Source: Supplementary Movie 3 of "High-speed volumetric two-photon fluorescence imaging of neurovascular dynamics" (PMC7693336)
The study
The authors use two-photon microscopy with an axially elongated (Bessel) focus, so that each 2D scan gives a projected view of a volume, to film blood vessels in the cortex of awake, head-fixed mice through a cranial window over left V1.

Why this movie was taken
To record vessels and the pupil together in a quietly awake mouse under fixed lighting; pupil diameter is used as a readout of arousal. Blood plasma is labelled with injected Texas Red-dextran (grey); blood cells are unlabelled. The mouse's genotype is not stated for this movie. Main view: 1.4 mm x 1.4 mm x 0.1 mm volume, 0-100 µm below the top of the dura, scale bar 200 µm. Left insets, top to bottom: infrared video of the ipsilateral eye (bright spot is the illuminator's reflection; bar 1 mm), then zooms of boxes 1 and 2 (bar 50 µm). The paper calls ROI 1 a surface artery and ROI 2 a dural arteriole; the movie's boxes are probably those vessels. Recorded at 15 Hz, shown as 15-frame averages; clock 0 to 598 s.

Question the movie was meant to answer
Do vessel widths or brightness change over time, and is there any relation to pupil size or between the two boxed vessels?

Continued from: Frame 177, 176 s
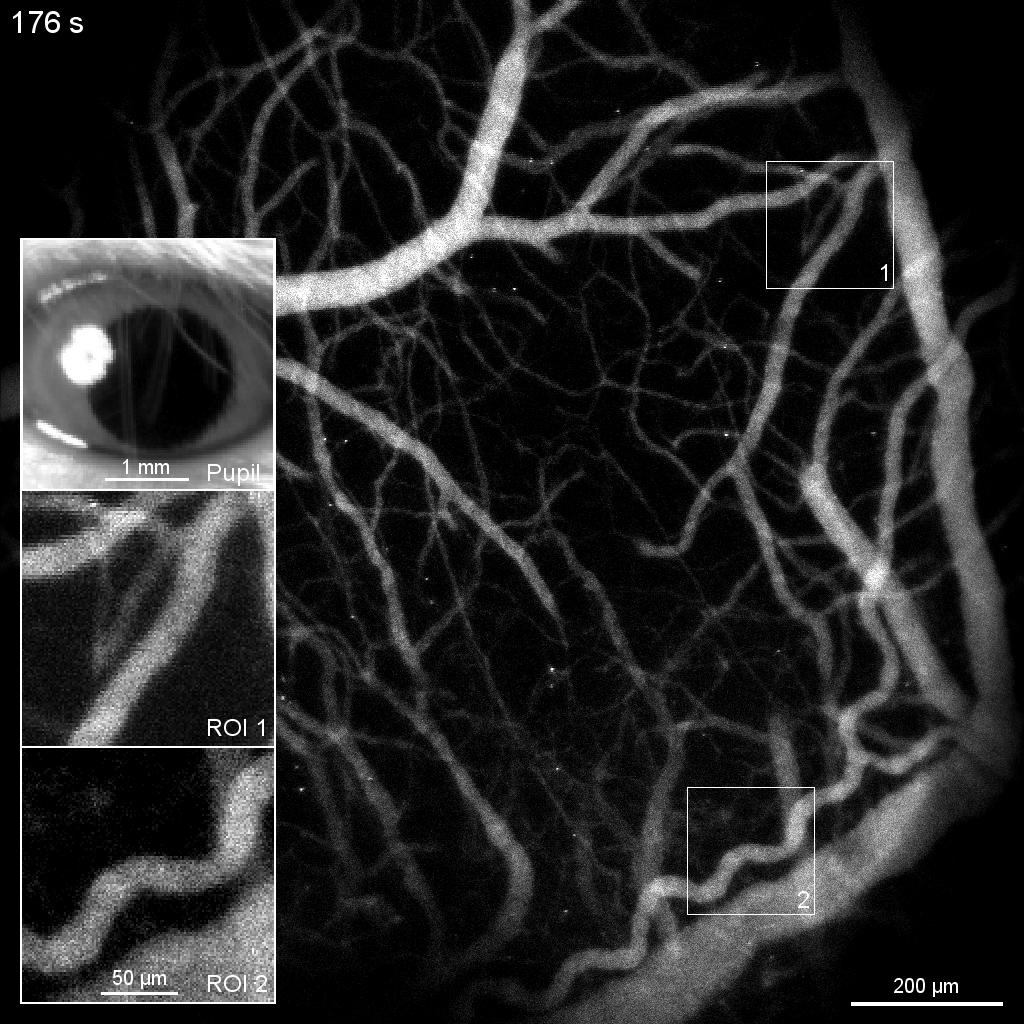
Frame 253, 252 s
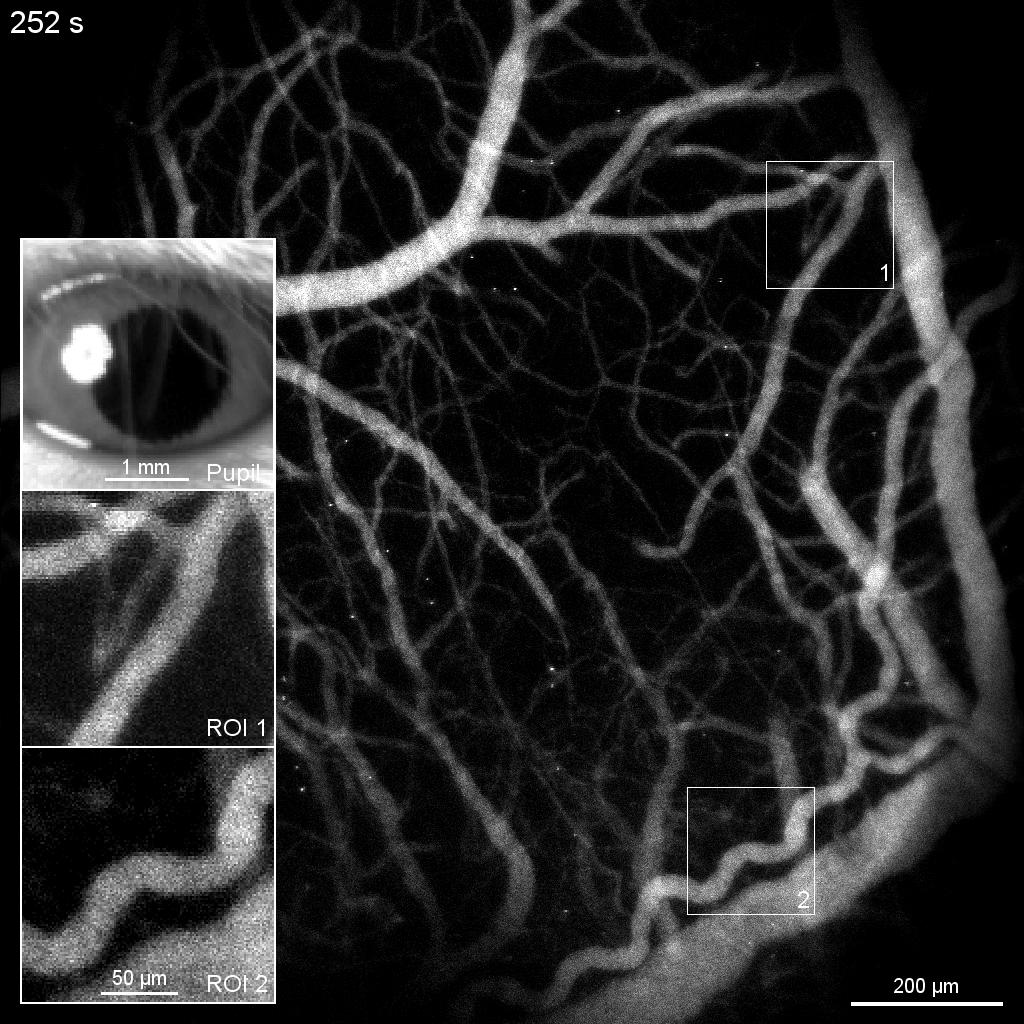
The dural arteriole (ROI 2) releases the contraction it took on during the arousal episode, with its smooth muscle relaxing well after the pupil had come down. It is still near 21 µm at 189 s, then widens to about 24-25 µm at 198-201 s and stays mostly between 22.5 and 25 µm through 252 s, close to its calibre before the episode. The reversal supports active vasoconstriction over a lasting tissue shift. Noradrenaline clearance and slow relaxation of smooth muscle would explain a recovery tens of seconds behind the iris, although sympathetic firing itself is not visible.

The mouse also blinks twice, near 197 and 229 s, and the surface artery (ROI 1) dilates briefly around each: by about a tenth, to 22.9 µm, starting just before the first, and by about 5% at the second. The pupil widens to about 1.9 mm after the first blink and otherwise drifts from roughly 1.7 mm to 1.6-1.7 mm, which fits quiet wakefulness with small stirrings.

Around 198 s both vessels widen together, as the artery dilates and the dural arteriole recovers. The beds are therefore not locked in opposition and appear to be controlled separately.

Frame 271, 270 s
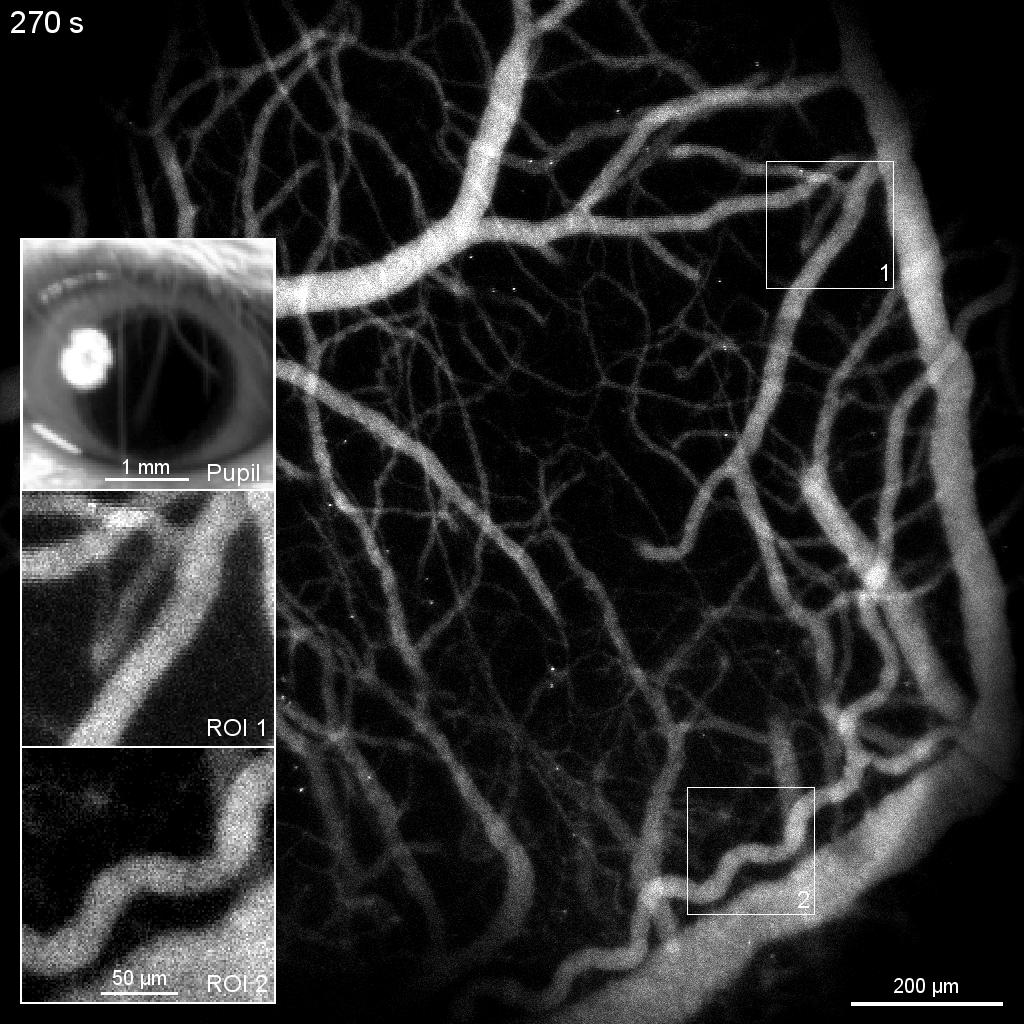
The mouse appears to start a second sharp arousal episode, and the surface artery dilates with it. The iris holds the pupil near 1.6-1.7 mm through 267 s, then opens it to about 1.8-1.9 mm by 270 s. The eye shifts at 269 s and the pupil's margin is blurred at 270 s, as expected if the eye or pupil was moving during that averaged second. Sympathetic drive to the dilator, with withdrawal of parasympathetic sphincter tone, is the likely cause. A few faint vessels also come into or out of view, so the brain probably moved slightly, perhaps with the body.

The surface artery (ROI 1) creeps up from about 20.6 µm at 266 s to 21.8 µm at 269 s, then jumps to 23.6 µm at 270 s, about 13% above its resting calibre. Relaxation of its smooth muscle as the cortex becomes active is likely, and the timing matches the movement and the start of the pupil dilation, as in the episode at 150 s.

The dural arteriole (ROI 2) is at most a few percent narrower than at 252-262 s, within its noise. If arousal is to contract it again, that contraction has not clearly begun, so only the pial half of the earlier pattern has repeated so far.

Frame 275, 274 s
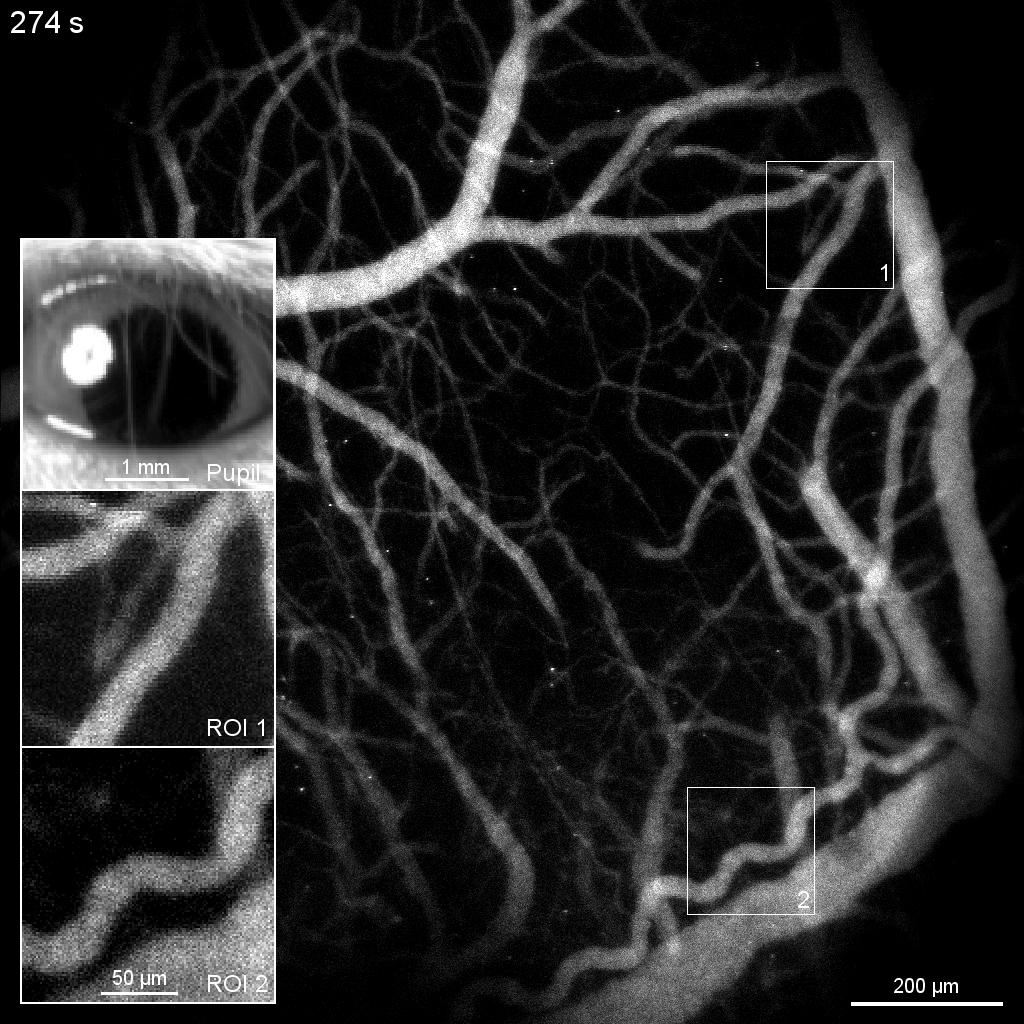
The mouse holds its second arousal episode for a few seconds, while its two arterial beds briefly part. The iris keeps the pupil near 1.8-1.9 mm through 274 s, now with a sharp margin, so dilator drive and reduced sphincter tone probably continue. Between 273 and 274 s the lower lid rises slightly, its reflection doubling within the averaged second. This is probably a small contraction of the orbicularis oculi, and it leaves nearly the whole pupil exposed.

The surface artery (ROI 1) stays dilated at about 23.5 µm through 272 s, then narrows to 21.4 µm by 274 s, near its resting calibre. Its smooth muscle regains tone although the pupil is still wide, so the dilation again marks the start of the episode and not its duration.

The dural arteriole (ROI 2) is about a tenth narrower, near 20.7 µm, at 271-273 s, and has already begun to widen, to 22 µm, at 274 s. A weak, brief contraction would fit the direction seen at 150 s, but a change lasting three seconds could also involve the brain movement.

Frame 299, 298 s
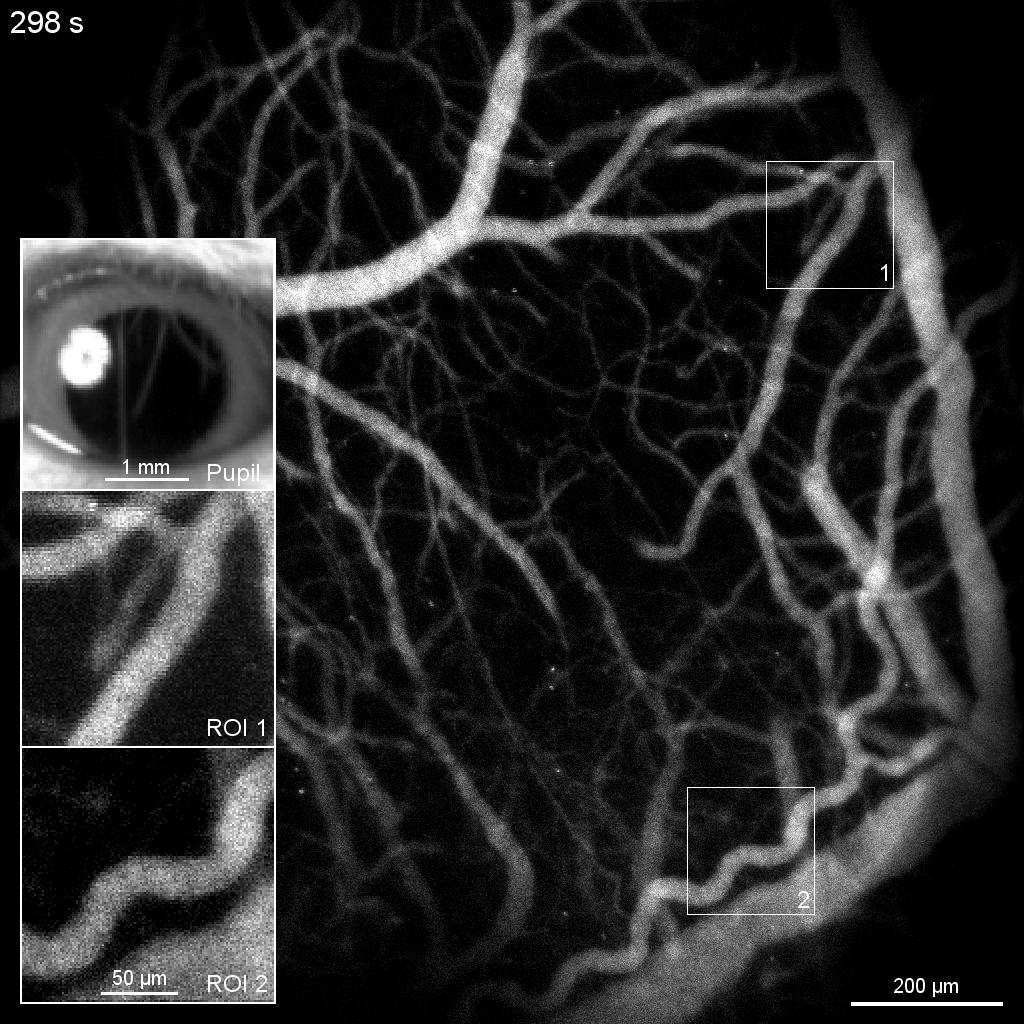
The second arousal episode proves short, and a third seems to begin. The iris brings the pupil from 1.8-1.9 mm at 274 s to 1.6-1.7 mm by 278 s and holds it near there, with a brief stir around 292 s as the eye shifts. By 298 s it has reopened the pupil to about 1.9 mm, as the lids open wider and the eye moves again. Such fast swings under fixed lighting fit autonomic drive rising and falling: sphincter tone probably returns first, then is inhibited again as dilator drive resumes.

The dural arteriole (ROI 2) re-widens at once, to about 24 µm at 275-276 s, and then stays between about 22 and 23.5 µm. Its weak contraction at 271-273 s therefore did not outlast the pupil, unlike the long one in the 150 s episode. The smaller, shorter arousal may have recruited less sympathetic drive.

The surface artery (ROI 1) rests near 20.5-21 µm, widens slightly with the stir at 292 s, and jumps to about 24 µm at 298 s, 13% above its resting calibre. The new pupil dilation therefore starts together with pial smooth-muscle relaxation, as the previous ones did.

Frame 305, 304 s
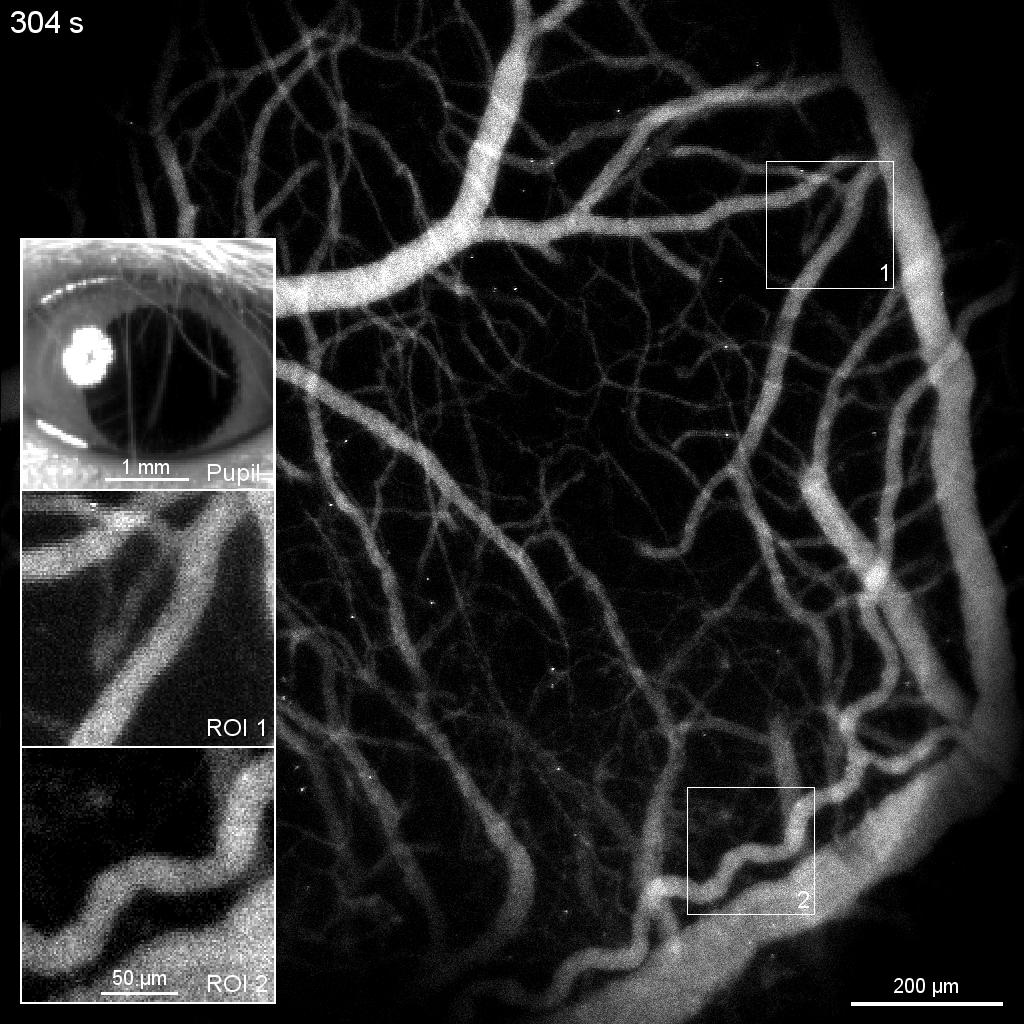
The surface artery finishes a short dilation while the third arousal episode begins to ease, and the mouse also shifts its gaze. ROI 1 peaks at about 24.7 µm at 299 s, some 16% above rest, and is back to about 21 µm by 303-304 s. The iris opens the pupil to about 2.0 mm at 299-300 s and is closing it slowly, to about 1.85 mm by 304 s, so dilator drive probably outlasts the arterial response.

Around 300-301 s the pupil moves roughly 0.2 mm relative to the illuminator's corneal reflection, which barely moves. The extraocular muscles have therefore rotated the eye, and it stays turned. The lower lid rises briefly at 301 s and is down again by 302 s, which fits a partial blink accompanying the gaze shift.

The dural arteriole (ROI 2) goes from about 23.5 µm at 298-300 s to about 22 µm at 301-304 s, also along parts of its winding course outside the box. A weak contraction following the pial dilation by a few seconds would fit the earlier episodes, but the change is close to its noise.

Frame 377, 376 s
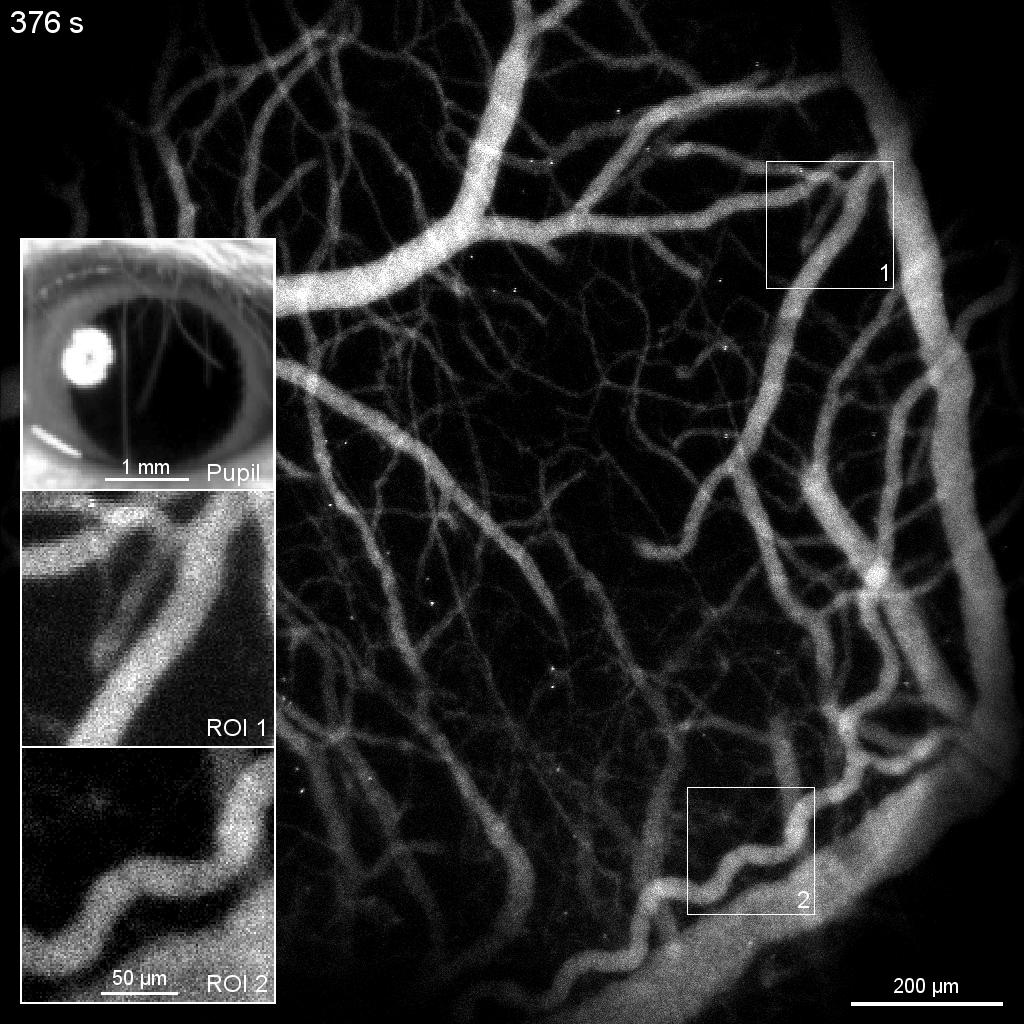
The mouse's third arousal episode ends, and a slower, larger one builds. The iris brings the pupil down to about 1.6-1.7 mm by 316 s and below 1.6 mm by 328 s. It reopens it to roughly 1.75 mm at 332 s as the eye moves, lets it vary between 1.7 and 1.85 mm to 360 s, then opens it to 2.0 mm by 364 s and 2.1 mm at 375-376 s, among the widest yet. The lids also open wider, so sympathetic drive to both the dilator and smooth muscle in the lids is possible.

The surface artery (ROI 1) dilates three times, each near a step in the pupil: slightly at 333 s, by nearly a tenth at 361-366 s, and by almost 20% at 375-376 s, when it reaches 24.7 µm. Between the last two it falls back to about 20.6 µm at 370 s although the pupil stays near 2.0 mm. Its smooth muscle therefore relaxes in bursts that probably reflect cortical activity, and does not simply follow pupil size.

The dural arteriole (ROI 2) dips to about 21 µm near 308-310 s, relaxes to 23-24 µm from 316 to 352 s, and is about 22 µm as the pupil widens from 360 s. This slower, opposite change fits renewed sympathetic tone, but it is modest.

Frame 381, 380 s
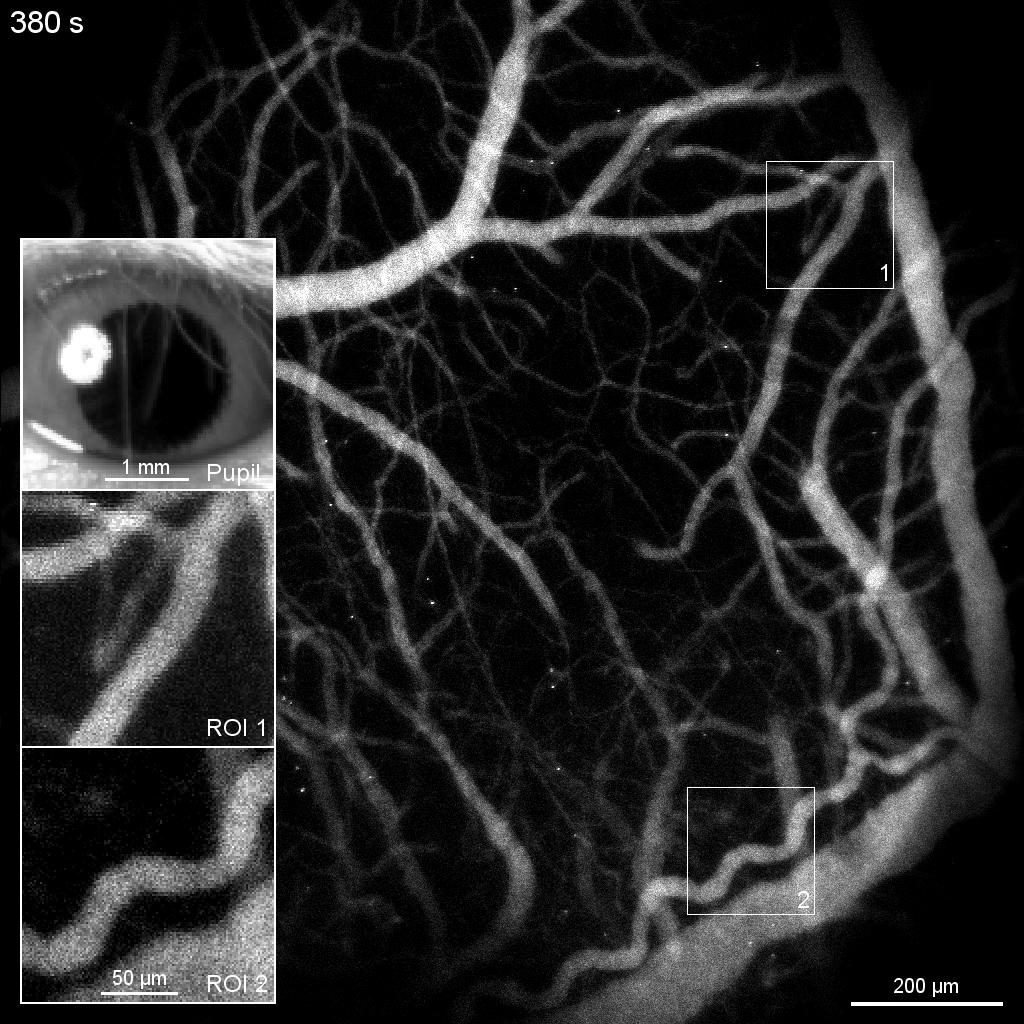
The mouse's large arousal episode is now breaking, as the iris quickly gives up its wide opening and the surface artery narrows with it. The pupil stays near 2.1 mm through 378 s, then falls to about 1.9-2.0 mm at 379 s and 1.8 mm at 380 s, exposing a broader ring of iris while the lids remain open. Closing this fast after a slow build-up suggests that the parasympathetic sphincter pathway has been released from inhibition, with the dilator's sympathetic drive probably fading too.

The surface artery (ROI 1) holds its peak of 24.7 µm to 377 s, then falls to 22 µm by 380 s, a loss of about a tenth. Its narrowing starts about a second before the pupil's. Smooth muscle is regaining tone, probably as cortical activity subsides.

The dural arteriole (ROI 2) is slightly narrower at 378-380 s, near 21 µm, than at 376 s. A contraction that follows the pial dilation by a few seconds would fit earlier episodes, although the change is close to its noise and some fine vessels shift in and out of view, so tissue movement could contribute.

